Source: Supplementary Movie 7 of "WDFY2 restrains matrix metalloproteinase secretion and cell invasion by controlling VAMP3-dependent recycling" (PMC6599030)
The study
The authors study WDFY2, a protein found on endosomes that has a FYVE domain (which binds the lipid PtdIns3P), in cultured human cells. They ask what it does in the sorting and recycling of endocytosed cargo, partly by comparing wild-type cells with CRISPR/Cas9 WDFY2 knockout cells.

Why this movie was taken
It is the wild-type control for a test of whether loss of WDFY2 affects endosomal tubules; a separate movie shows knockout cells. The cells are living hTERT-RPE1, labelled WT in the frames. Red is mCherry-2xFYVE(WDFY2), a probe made of two copies of the WDFY2 FYVE domain. It reports PtdIns3P-containing endosomal membrane, and the authors use it to see endosomal tubules without supplying WDFY2 function. There is one panel, a close-up of a small region of a cell, from deconvolved widefield microscopy. One image per second, printed clock 0 to 29 s. Scale bar 1 µm.

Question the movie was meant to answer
In wild-type cells, do endosomes form tubules during the recording, and if so, how long are they and how long do they last?

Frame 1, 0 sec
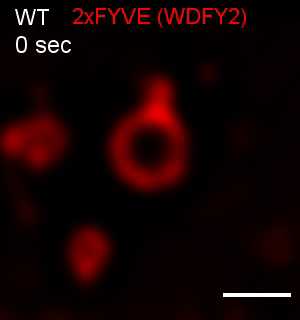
Early endosomes receive what the cell has just internalised and sort it: cargo bound for degradation stays in the vacuolar body, while cargo to be reused is drawn into narrow tubules that pinch off as carriers. In other work, the kinase Vps34 makes PtdIns3P on the cytosolic face of these membranes, and sorting nexins, actin and motors shape, pull and cut the tubules. WDFY2 binds PtdIns3P, and the study asks whether it influences this traffic. The probe here carries only its FYVE domains, so it marks the membrane without replacing the protein, and these wild-type endosomes set the baseline for tubule length and lifetime.

At the start, one large endosome, about 1.2 µm across, has PtdIns3P all around its limiting membrane and an unlabelled lumen. It already bears a short tubule, reaching roughly 0.5 µm from the body, with the strongest probe signal at its base. That could mean PtdIns3P or the probe is concentrated at the neck, or simply that curved membrane is packed below the resolution limit, which also makes the tubule look thicker than it is. Smaller neighbouring endosomes carry bright patches, possibly buds or tethered vesicles. Whether this tubule is growing, retracting or about to separate cannot yet be told.

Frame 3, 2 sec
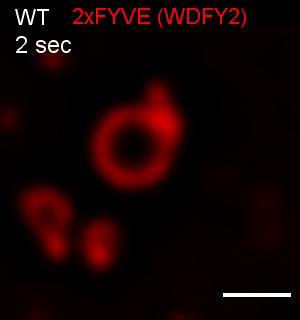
The large endosome briefly sends out a longer tubule. At 1 s a faint PtdIns3P-positive thread runs on from the short stalk and bends away from it, bringing the whole tubule to roughly 1.2 µm. By 2 s only a stub of about half a micrometre remains, still joined to its bright base. The distal part may have pinched off as a carrier, retracted or left focus; a faint spot nearby cannot be traced to it.

The body shifts about 0.25 µm while the stub's tip hardly moves, and the bright base ends up farther round the membrane. The tubule is perhaps held by a microtubule or actin while the vacuole turns.

The smaller endosome beside it, probably the same one throughout, travels about 1 µm in two seconds and draws out into a teardrop with its bright end leading, a speed and shape that suggest motor pulling. Its neighbour moves back and forth, keeping its bright patch at one pole.

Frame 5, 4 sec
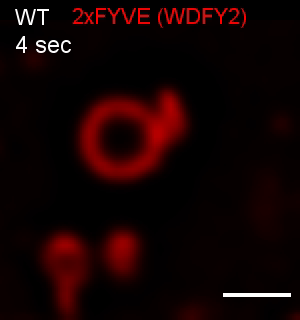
The large endosome keeps its tubule, and the tubule bends rather than simply shortening. By 4 s the membrane leaves the body sideways and then turns back along it to a blunt tip, about 0.7–0.8 µm along the bend. The body has moved roughly 0.2 µm one way and the tip a similar distance the other, while the intense PtdIns3P signal at the base has thinned into this elbow. The bright base was therefore probably partly a folded stretch of tubule lying against the vacuole, now opened out by opposing pulls. A small vesicle tethered to the neck would look similar, and no scission is visible.

The teardrop endosome keeps travelling tail first at about 0.4 µm/s, its tip slightly outpacing its body, as expected if motors pull on the tail. The tail is now at least 0.5 µm long and reaches the edge of view. The neighbour's bright patch has switched poles, so its membrane domain is not fixed in orientation as it seemed earlier.

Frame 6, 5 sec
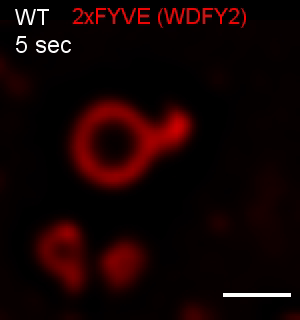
The large endosome still holds its tubule, but the membrane has swung outward. The arm that ran back beside the vacuole is now a compact, blunt end roughly where the elbow was, about 0.55 µm from the body. PtdIns3P signal is now strongest at this end, about 60% above the vacuole membrane, while the neck is only about a quarter brighter than that membrane. The bright region has thus not stayed at the base, which argues against a fixed PtdIns3P-rich neck. The end is probably a shortened or folded arm, or one tilted along the viewing axis; a swelling before fission would look similar. The neck remains continuous, so no carrier has been released.

The teardrop endosome has stopped travelling tail first: its tail tip lies about 0.4 µm back toward the body, leaving a tail of about 0.3 µm, and the body itself moves back slightly. Loss of motor grip followed by tension-driven recoil would fit, but the tail's end may instead have pinched off out of view. The neighbour is rounder and less polarised.

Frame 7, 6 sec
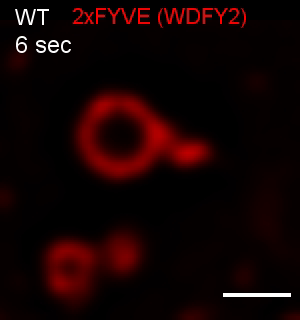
The large endosome's tubule now narrows to a waist between its base and its end, as it might before a carrier is cut off, but it is still attached. PtdIns3P signal across the waist is about as strong as on the vacuole membrane, which a separated bud would be unlikely to give, although a carrier lying closer than the resolution limit cannot be strictly excluded. The tubule's end has swung about 0.45 µm around the vacuole in one second and become an elongated bud, its tip roughly 0.7 µm from the body. The vacuole is drawn into a cone toward the bud while its body shifts about 0.15 µm the opposite way, which suggests tension along the tubule, perhaps from a motor or actin. Signal has returned to the base, so bright spots here probably follow membrane geometry.

The teardrop endosome has rounded up, its body moving about 0.25 µm toward its former tail, of which only a faint remnant shows. Resorption of the tail into the body fits this better than scission, since no separate piece appears, but tilt out of focus remains possible.

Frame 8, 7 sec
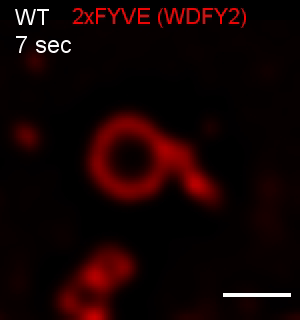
The large endosome's tubule has lengthened without separating: its end is now an arm running on from an elbow, with the whole tubule about 1.2 µm along the bend, against 0.7–0.8 µm a second earlier. The bud and vacuole moved about 0.5 and 0.35 µm in nearly the same direction. PtdIns3P signal across the narrowing between elbow and bud stays about as strong as on the vacuole membrane, so the waist has neither thinned further nor been cut. The vacuole stays conical at the tubule base, consistent with continued pulling, perhaps by a motor on the tip. Whether membrane flowed out of the body or a folded or tilted stretch straightened cannot be told.

The two smaller endosomes, if their identities hold, now touch, the former teardrop again moving toward its old tail, by about 0.45 µm. Signal is strong where they meet, as two adjoining membranes would give. Tethering is possible, and in other work precedes fusion of early endosomes, but their lumens remain separate.

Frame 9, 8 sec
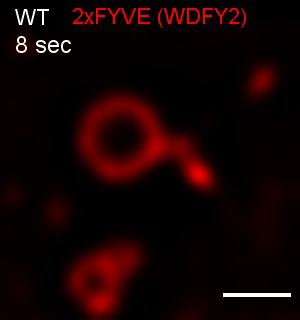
The large endosome's tubule stays attached, but its membrane is sorting into a thin neck and a dense bud, a shape compatible with carrier formation, though no cut is visible. The vacuole moves about 0.3 µm away while the elbow shifts only about 0.1 µm, so the neck is drawn narrower and fainter. This fits a tubule held partway along, perhaps by a microtubule-bound motor, while the body pulls against it. The bud's tip draws back nearly 0.3 µm and its PtdIns3P signal becomes more compact and intense, leaving the tubule about 1.1 µm long along the bend. Membrane from the tip probably gathered into the bud, although tilt or refocusing would look similar.

The two touching endosomes now show one resolved lumen with a lobe beside it. Fusion is possible, but the lumen has not enlarged, so overlap or deformation of the second endosome explains this equally well. A short PtdIns3P-positive vesicle also appears farther away and cannot be traced to this tubule.

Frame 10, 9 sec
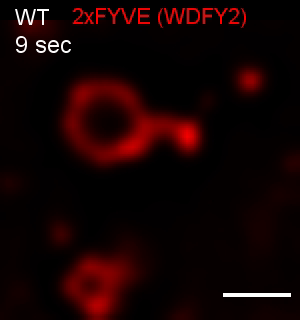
The large endosome keeps its tubule: the bud carried at the tip is still joined by a continuous PtdIns3P-positive neck, so the thinning at 8 s did not end in scission. Bud and vacuole move the same general way, by about 0.6 and 0.35 µm, and the bud swings partly around the body. The elbow travels about 0.25 µm too, which weakens the earlier idea that it was held in place. More likely the whole endosome is being pulled along, with the tubule following flexibly. The bud is now short and hooked, leaving about 1 µm of membrane along the bend.

The strongest signal on the body now lies 0.3–0.4 µm from the tubule base. It could be a migrating PtdIns3P domain, a new bud or a docked vesicle, but it is not tied to the neck.

On the smaller endosome, the adjoining lobe fades while the lumen stays the same size. This gives no support for fusion; the partner may have left focus. The distant vesicle remains separate.

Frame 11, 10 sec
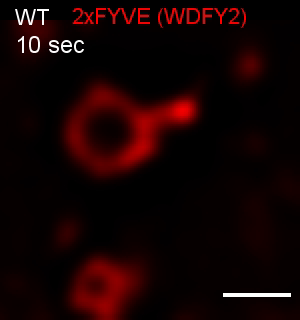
The large endosome keeps its tubule through another second, and the tubule is now straight. The hooked, dense bud has swung about 0.4 µm around the vacuole while the body shifted about 0.15 µm the opposite way. These opposed movements leave a continuous PtdIns3P-positive neck ending in a compact bud, roughly 0.75 µm from body to tip. That is shorter than the bent length at 9 s, but tilt or a folded tip could account for the difference. A motor pulling on the bud against drag on the vacuole would straighten the membrane this way; no scission is seen.

The strong signal on the body is spreading into a band that reaches nearly to the tubule base, which favours a membrane domain or bud over a separate docked vesicle. Away from the tubule, the vacuole has been drawn into a blunt corner, suggesting a second local pull or an early bud.

The smaller endosome's side lobe is again distinct without lumen enlargement, so fusion remains unsupported.

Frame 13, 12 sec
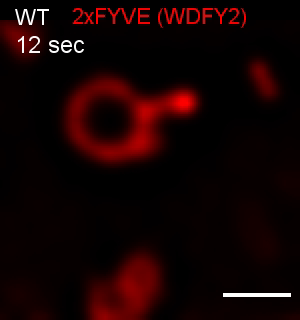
The large endosome keeps its tubule in a nearly steady state: a thin, straight neck carrying a compact bud, still continuous with the vacuole. Bud and body drift together by only about 0.1–0.15 µm. The bud reaches out about 0.1 µm at 11 s and draws back by 12 s, leaving roughly 0.7 µm from body to tip. Pull on the bud and membrane tension are probably close to balanced. A tubule has now been present for 12 s, though its continuity through the 1–2 s shortening is uncertain.

The band of PtdIns3P signal on the body gathers into a blunt bump about 0.45 µm from the tubule base, either an early second bud or a vesicle docked there. The vacuole's opposite corner has rounded off, so that deformation was transient.

The smaller endosome's lobe now rivals its partner in size and has a faintly dimmer interior, so it is probably a separate endosome rather than a bud. Farther off, an isolated rod about 0.6 µm long resembles a tubular carrier, but its origin is unknown.

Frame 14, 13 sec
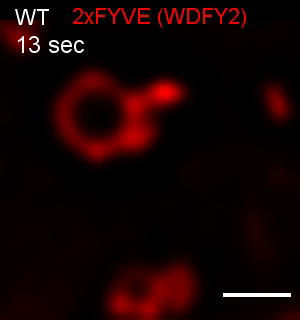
The large endosome keeps its tubule, but its pulling geometry is loosening. The bud moves about 0.3 µm and the vacuole about 0.2 µm in the same direction, so the bud comes about 0.1 µm closer and its neck shortens while PtdIns3P signal stays continuous. The bud lengthens slightly, leaving the tip still about 0.7 µm out. Slight recoil as pull eases would fit, as would tilt; no carrier is released.

The second bump now projects about 0.1 µm farther because it lags behind the moving vacuole. An early bud restrained from outside, perhaps by actin or a motor, would do this, but so would a docked vesicle. The vacuole also becomes angular, with two further low corners, probably other points of local pull; the last such corner was transient.

The smaller endosomes move together, and the lobe swings outward without merging its lumen with its partner's, which favours tethering over fusion. The isolated rod travels about 0.4 µm roughly along its own length, as a motor-driven carrier would.

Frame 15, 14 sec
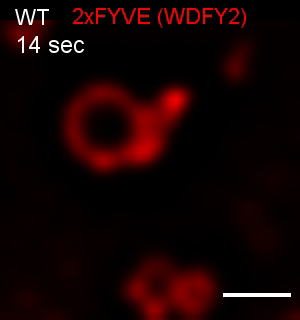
The large endosome keeps its tubule, but the tubule's root now spreads along the vacuole. Bud and body travel together by about 0.2 µm, while the bud's axis tips over and PtdIns3P signal fills the cleft that separated its neck from the second bump. The signal now runs obliquely from bud to bump, roughly 1.2 µm end to end, and the former base is less distinct. The bump may therefore be the root of a tubule lying partly against the vacuole, rather than a separate second bud. Two neighbouring protrusions blurred together would look similar. The bump moves with the body this time, which weakens the idea that it was held from outside. One vacuole corner has rounded off, while the other persists.

The smaller endosomes also move together, by 0.2–0.3 µm, and the lobe now shows a dim lumen of its own, strengthening the case for two touching but unfused endosomes. The isolated rod is gone from its place. A fainter, comma-shaped carrier about 0.8 µm away may be the same one moving fast, but that link is uncertain.

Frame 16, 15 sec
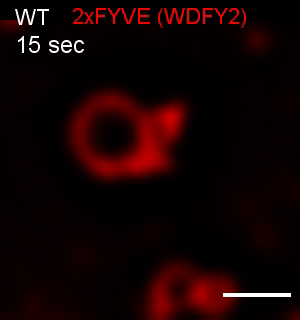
The large endosome draws its tubule back toward its body without releasing it. The bud moves about 0.3 µm, the vacuole only about 0.15 µm in roughly the same direction, so the bud comes 0.15–0.2 µm closer and becomes wedge-shaped, still joined by a short PtdIns3P-positive neck that is dimmer than the bud but no dimmer than the vacuole membrane. Recoil after pull on the tip weakens would fit, as would tilt.

The cleft between bud and second bump has reopened, and the bump now tapers outward to its own point, about 0.1 µm farther out. This weakens the 14 s idea that the bump roots the same tubule: two protrusions sharing one PtdIns3P-rich sector look more likely, the second perhaps being pulled out as a new tubule.

The smaller endosomes again travel together, by about 0.3 µm, with strong signal at their contact and no merged lumen, as expected if tethered. The comma-shaped carrier appears to have moved about 0.5 µm along its tail's direction and rounded up, consistent with motor transport, though its signal also drops to about a third, so it is probably leaving focus.

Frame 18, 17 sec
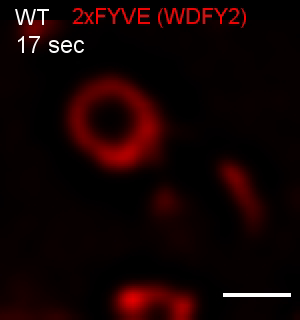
The large endosome has most likely released its tubule as a carrier: the clearest scission candidate so far. At 16 s the bud has moved about 0.3 µm but is still joined to the body near the second bump, by a short neck about as bright as the vacuole membrane, which revives the 14 s idea that the two share a root. A faint thread runs about 1 µm outward from the bud, toward a dim, unfocused elongated compartment that has lain there for several seconds. By 17 s the bud is gone and a free rod about 1.1 µm long lies along that path, with no signal bridging the gap of 1 µm or more to the vacuole. The protrusions lose about as much PtdIns3P signal as the rod contains, while the vacuole hardly dims. Membrane was therefore probably drawn from bud into thread, perhaps by a motor, then cut. The cut falls between frames, and the unfocused compartment rising into focus as the bud left it remains possible.

The vacuole then shifts about 0.2 µm and rounds up, as expected when tension is released. The second bump shrinks to a faint corner, and a dim, unconnected spot beyond it may be a fragment. The tubule was thus attached until about 16 s.

The smaller endosomes now form an arch with two bright poles at the edge of view, so their identities are uncertain.

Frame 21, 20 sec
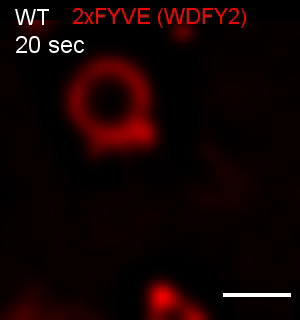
The large endosome makes a new tubule within a second or two of the likely release, so its rounding at 17 s was only a pause. At 18 s the PtdIns3P-rich sector bears two low protrusions and, between them, a faint thin projection that points toward an arch of membrane about 0.6 µm long. By 19 s one protrusion has become a bent tubule about 0.9 µm long, and a fainter thread leads from it toward a small vesicle about 1 µm away. By 20 s only a bright, blunt stub remains, while the other protrusion shrinks to a corner. The thread's disappearance and the vesicle's 0.2 µm move outward would fit pulling followed by scission, but retraction or loss of focus is equally possible.

The arch at 18 s may be the distal tubule on a neck too thin to resolve, since weak signal spans the gap, or a passing carrier that briefly touched the endosome. It could be the 17 s rod returning, but it holds only about a third of that rod's signal. Tubules repeatedly arise from this sector, which suggests a lasting membrane domain that supports their formation.

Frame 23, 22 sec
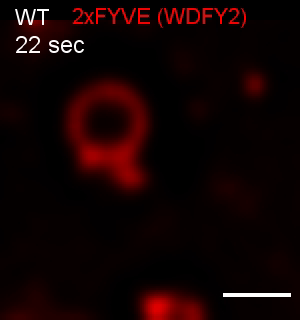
The large endosome regrows a tubule from the same PtdIns3P-rich sector. By 21 s the bright stub has subsided, leaving two low, close-set protrusions. By 22 s one is a short, thick tubule reaching about 0.5 µm from the body, while the other has brightened into a blunt bump. Continuous PtdIns3P signal joins both to the vacuole, so this interval shows retraction or reorientation followed by growth, with no cut visible.

The vacuole moves steadily toward its protrusions, by about 0.17 µm each second, and in the second step the tubule tip advances about 0.3 µm. A tip outrunning its body suggests that motors or actin pull the tubule and drag the endosome behind. Rotation of the vacuole could contribute, since it would also change how far the protrusions appear to reach.

A small vesicle about 1.6 µm from the vacuole edge could be the one seen nearer at 20 s, but that requires a jump of roughly 1 µm in one second. It shows no link to the new tubule.

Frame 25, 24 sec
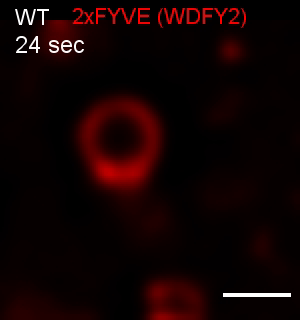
The large endosome stretches its tubule into a bud on a thin neck; the tubule then dims and spreads but appears to stay attached. By 23 s the bud has moved about 0.2 µm outward while the vacuole stays put, leaving a dimmer end roughly 0.6 µm out on a PtdIns3P-positive neck about two-thirds as bright as the vacuole membrane. This fits a pull on the tip that thins the neck. By 24 s the compact bud has become a faint, blurred strand that still runs unbroken from the vacuole, about 1 µm outward along the same path. Further thinning or tilt out of focus explains this better than a cut, although a departing carrier too close to resolve cannot be excluded.

The vacuole meanwhile moves about 0.3 µm toward the tubule, and the strand's far end advances about 0.5 µm the same way, so the body follows its tubule instead of recoiling from it. A motor on the tubule would do this. The second bump merges into a broad PtdIns3P-rich cap, so the tubule-forming sector persists.

The endosome at the edge of view now shows a ring around one lumen, so the earlier arch with two bright poles was probably one vacuole with uneven signal.

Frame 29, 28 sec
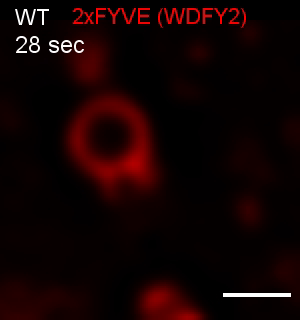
The large endosome keeps its faint distal tubule until 27 s, then shows two prongs on the same PtdIns3P-rich sector. The blurred strand condenses at 25 s into a bud about 0.8 µm from the vacuole on a barely visible link, and lies about 0.5–0.6 µm away at 26 and 27 s. In those two frames the link is roughly two-thirds as bright as the bud, whereas the similarly dim spot beside the vacuole at 17 s had no link, so the bud was probably still attached. A released carrier lingering nearby is less likely. The bud is gone by 28 s, and retraction, scission and loss of focus would all look alike.

The cap meanwhile gathers into one corner by 26 s and barely moves through 27 s. Then the vacuole shifts about 0.25 µm back and two prongs appear, each about 0.3–0.4 µm long and roughly 0.6 µm apart at their tips, which lag behind the body. Two external attachments, perhaps motors or actin, would hold membrane this way, although rotation into view could contribute.

On the opposite side, another PtdIns3P-positive compartment now almost touches the vacuole, with no sign of fusion.

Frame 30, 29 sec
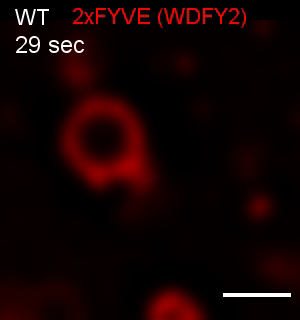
The large endosome ends the recording still remodelling its tubule-forming sector: one prong collapses while the other holds. The vacuole shifts only about 0.1 µm, yet the first prong shortens by about 0.15–0.2 µm into a blunt corner, as expected if an external attachment let go and tension drew the membrane back; scission of its tip or tilt would look similar. The other prong keeps its reach of about 0.4 µm and stays continuous with the vacuole. A faint PtdIns3P-positive haze curves on from it, perhaps an unfocused distal tubule or a passing vesicle.

The compartment on the opposite side shifts about 0.2 µm and stays close enough for its signal to blur into the vacuole's, but the lumen does not change, so there is still no evidence of fusion.

Over 29 s, this wild-type endosome repeatedly forms tubules, mostly 0.5–1.2 µm long, from one PtdIns3P-rich sector that itself travels around the vacuole. The first lasted until about 16 s; later ones lasted from about 2 s to, probably, 5–6 s (22–27 s). Release at 16–17 s is likely but unproven. One endosome cannot show WDFY2's effect without a comparison across many wild-type and knockout endosomes.

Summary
Early endosomes keep cargo for degradation in a vacuole and send cargo for reuse into tubules. In other work, Vps34 makes most of the PtdIns3P marked here (PMC8946653), while sorting nexins, actin and motors shape, pull and cut the tubules (PMC8047104). One large endosome, about 1.2 µm across, starts with a short tubule that briefly reaches 1.2 µm at 1 s. From 4 to 15 s the tubule bends, swings around the vacuole, thins and re-extends (1.2 µm at 7 s), then carries a compact bud on a straight neck at 10–12 s. At 16–17 s it probably leaves as a carrier: a free rod about 1.1 µm long appears, holding about as much signal as the protrusions lose, and the vacuole rounds up, though the cut is unseen. A second tubule shows at 18–19 s and retracts or is released by 20 s. A third grows at 22 s, thins into a dim strand or bud that probably stays attached through 27 s, and two prongs follow at 28 s, one collapsing by 29 s. The vacuole keeps nearly the same size. Nearby endosomes touch, but no fusion is shown.

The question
Yes, this wild-type endosome forms tubules, but the movie answers only partly how long they last. Most are about 0.5–1.2 µm from base to tip, clearest at 0, 7, 12 and 19 s. The first was present until about 16 s and never shorter than about 0.3 µm, but it predates the recording and its distal part was lost at 1–2 s, so its true lifetime is unknown. The next lasted about 2 s, the third probably 5–6 s, and those at 29 s were cut short by the movie's end. Lengths are minima if tubules tilt out of focus, and scission cannot be separated from retraction at one image per second. The companion knockout movie also shows one endosome, about 0.8 µm across, that repeatedly extends tubules up to about 0.65 µm. Tubulation therefore does not need WDFY2 in that example, but one endosome per genotype cannot show whether length or lifetime differs.

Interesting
1. The tubule-forming sector travels about half a turn around the vacuole by 21–24 s, then turns partly back, yet keeps producing tubules. From 12 s it often bears two protrusions 40–50° apart. Either a lasting membrane domain rides on a turning vacuole, or the domain itself migrates. Persistence is moderately certain; the mechanism is unknown. Imaging the probe with a sorting nexin or WASH marker, plus a fiducial on the vacuole, would separate these.

2. Vacuole and tubule tip sometimes move in opposite directions (4, 10 s) or the tip leads and the body follows (22, 24 s), suggesting external pulling. The movements are fairly clear, the force source a guess. In other work on this cell type, the motor adaptor JIP4 localises to such tubules on PtdIns3P-positive macropinosomes (PMC8325962). Fast volumetric imaging with labelled microtubules and actin, then acute dynein, kinesin or Arp2/3 inhibition, would test it.

3. The bud is brighter than its neck at 8–12 s. PtdIns3P may be enriched there, or more membrane may simply be packed below resolution. The probe is reported to bind membranes of different curvature (PMC8325962), so curvature preference alone need not explain it. I favour packing, with low confidence. The probe's ratio to a general membrane marker, at super-resolution, would decide.

